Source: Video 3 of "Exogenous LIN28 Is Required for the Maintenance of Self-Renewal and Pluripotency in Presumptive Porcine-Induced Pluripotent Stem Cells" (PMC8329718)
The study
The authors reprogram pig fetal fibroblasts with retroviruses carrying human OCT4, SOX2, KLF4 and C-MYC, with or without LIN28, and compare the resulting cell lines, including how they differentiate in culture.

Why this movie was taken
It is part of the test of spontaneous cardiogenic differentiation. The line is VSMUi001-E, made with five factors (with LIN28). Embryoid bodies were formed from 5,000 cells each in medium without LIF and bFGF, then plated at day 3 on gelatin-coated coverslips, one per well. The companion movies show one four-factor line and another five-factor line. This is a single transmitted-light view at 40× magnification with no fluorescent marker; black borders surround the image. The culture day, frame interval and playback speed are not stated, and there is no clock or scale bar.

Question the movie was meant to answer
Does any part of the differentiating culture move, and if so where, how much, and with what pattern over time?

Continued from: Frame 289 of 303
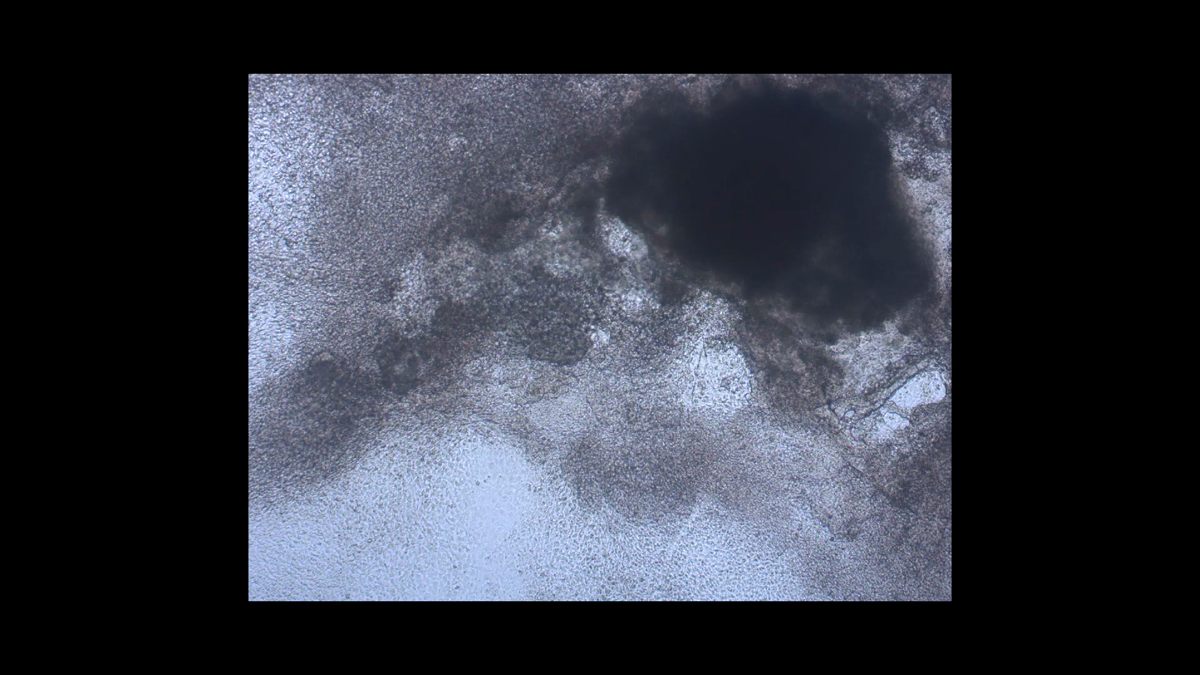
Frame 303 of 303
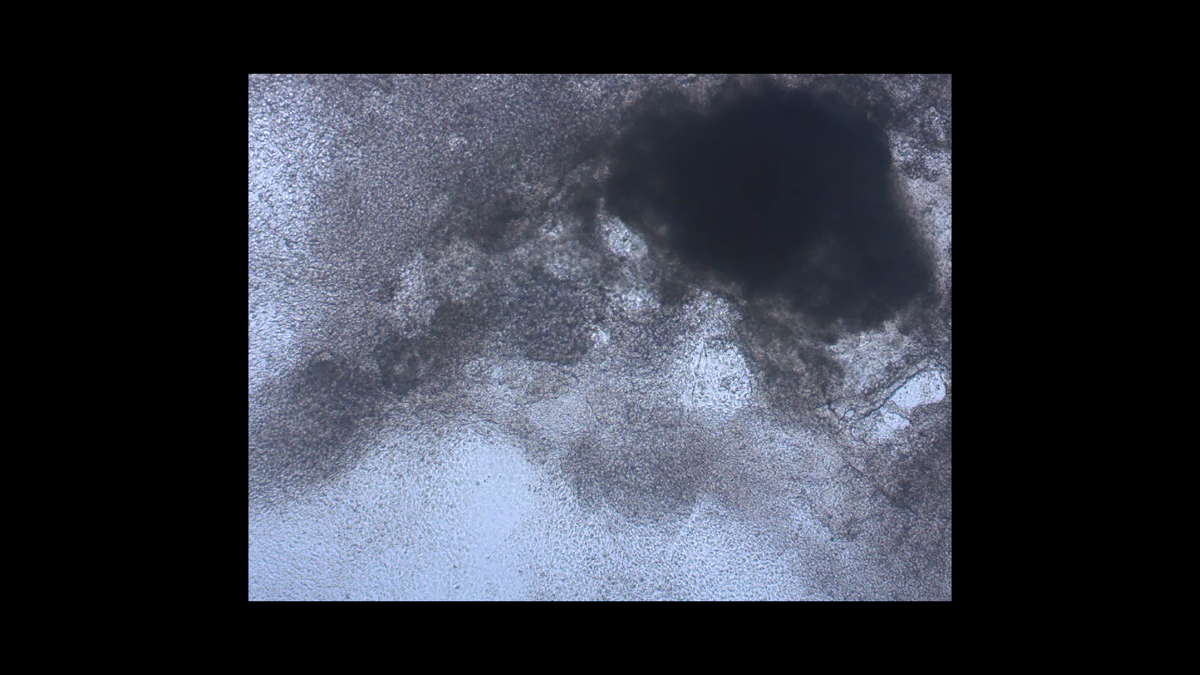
The ninth contraction relaxes and the movie ends at rest. At frame 295 the strip beside the large clear pocket is almost back in place while the granular patch is still displaced by about a third, and by frame 301 both have returned, the lobe flat-edged. The core, the pocket centre and the outer sheet have kept their positions from the first frame to the last.

Nine contractions of nearly equal size have now come and gone in the same tissue, about 34 frames apart on average, each reversing completely. That is spontaneous, rhythmic beating of a local, coupled group of cells, probably paced from the pocket side and re-stretched by elastic neighbours as calcium falls. Most of the culture never moves, as expected where contractile cells are a minority among other differentiated types. Cardiomyocytes are the likeliest cells. Smooth muscle is not excluded, nor is skeletal muscle, which can twitch spontaneously in cultures grown from pluripotent cells (PMC4672046).

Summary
An embryoid body from the five-factor pig iPSC line has spread into thick, mostly still tissue in which one area beats spontaneously. The area comprises the granular patch beside the core and the strip of tissue between the bright spot and the large clear pocket. It contracts nine times, first seen fully or partly contracted at frames 13, 49, 79, 115, 145, 181, 217, 253 and 289, and relaxes fully after each.

In every beat the patch and the strip draw toward each other, meeting near the bright spot. The patch moves up to about 0.5% of the image width, the strip about a third as far. The movie shows a new image only every six frames, so gaps of 30 and 36 frames fit one fairly steady cycle of about 34 frames. Probably pacemaker-like cells fire, gap junctions recruit their neighbours, calcium engages crossbridges, and elastic tissue re-stretches the cells as calcium falls.

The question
Yes, part of the culture moves. The active area spans roughly a third of the image width. Adjoining clumps and the near edge of the large pocket are tugged slightly; the core, the pocket's centre and the outer sheet stay still. Excursions are small, nearly equal in all nine beats, and leave no lasting displacement. Each contraction occupies a little over a third of the cycle, reaching its peak faster than it releases. Opposite motions of neighbouring tissue, absent outside the area, rule out drift, focus and compression as the cause. The authors' caption calls this cardiac beating, and cardiomyocytes are likeliest, but no marker in the movie excludes smooth or skeletal muscle. The rate per minute is unknown, because the frame interval is not stated.

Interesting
First, the beat has an order. The strip beside the large clear pocket moves before the patch when a beat is caught starting (frames 79 and 145, faintly at 283) and recovers before it when caught ending (55, 121, 157, 295). This could be a wave of excitation starting on the pocket side, or faster mechanics there. I am fairly sure of the order, less so of its cause. Fast calcium or voltage imaging would locate the pacemaker, and a gap-junction blocker would test the spread.

Second, movement stops short of the core and the outer sheet. The contractile cells may be a minority, or poorly coupled to passive neighbours. Staining for cardiac troponin T, smooth and skeletal muscle markers and connexin 43 would map cells and junctions, and calcium imaging would show whether excitation extends beyond the motion.

Third, rhythm differs between the companion lines. The four-factor movie beats about every 33 frames, also fairly evenly, whereas the other five-factor movie beats irregularly, with gaps from about 12 to 66 frames. One culture per line cannot attribute this to LIN28. Irregularity could reflect competing pacemakers or unstable calcium handling. Longer recordings of many embryoid bodies with known timing would test it.

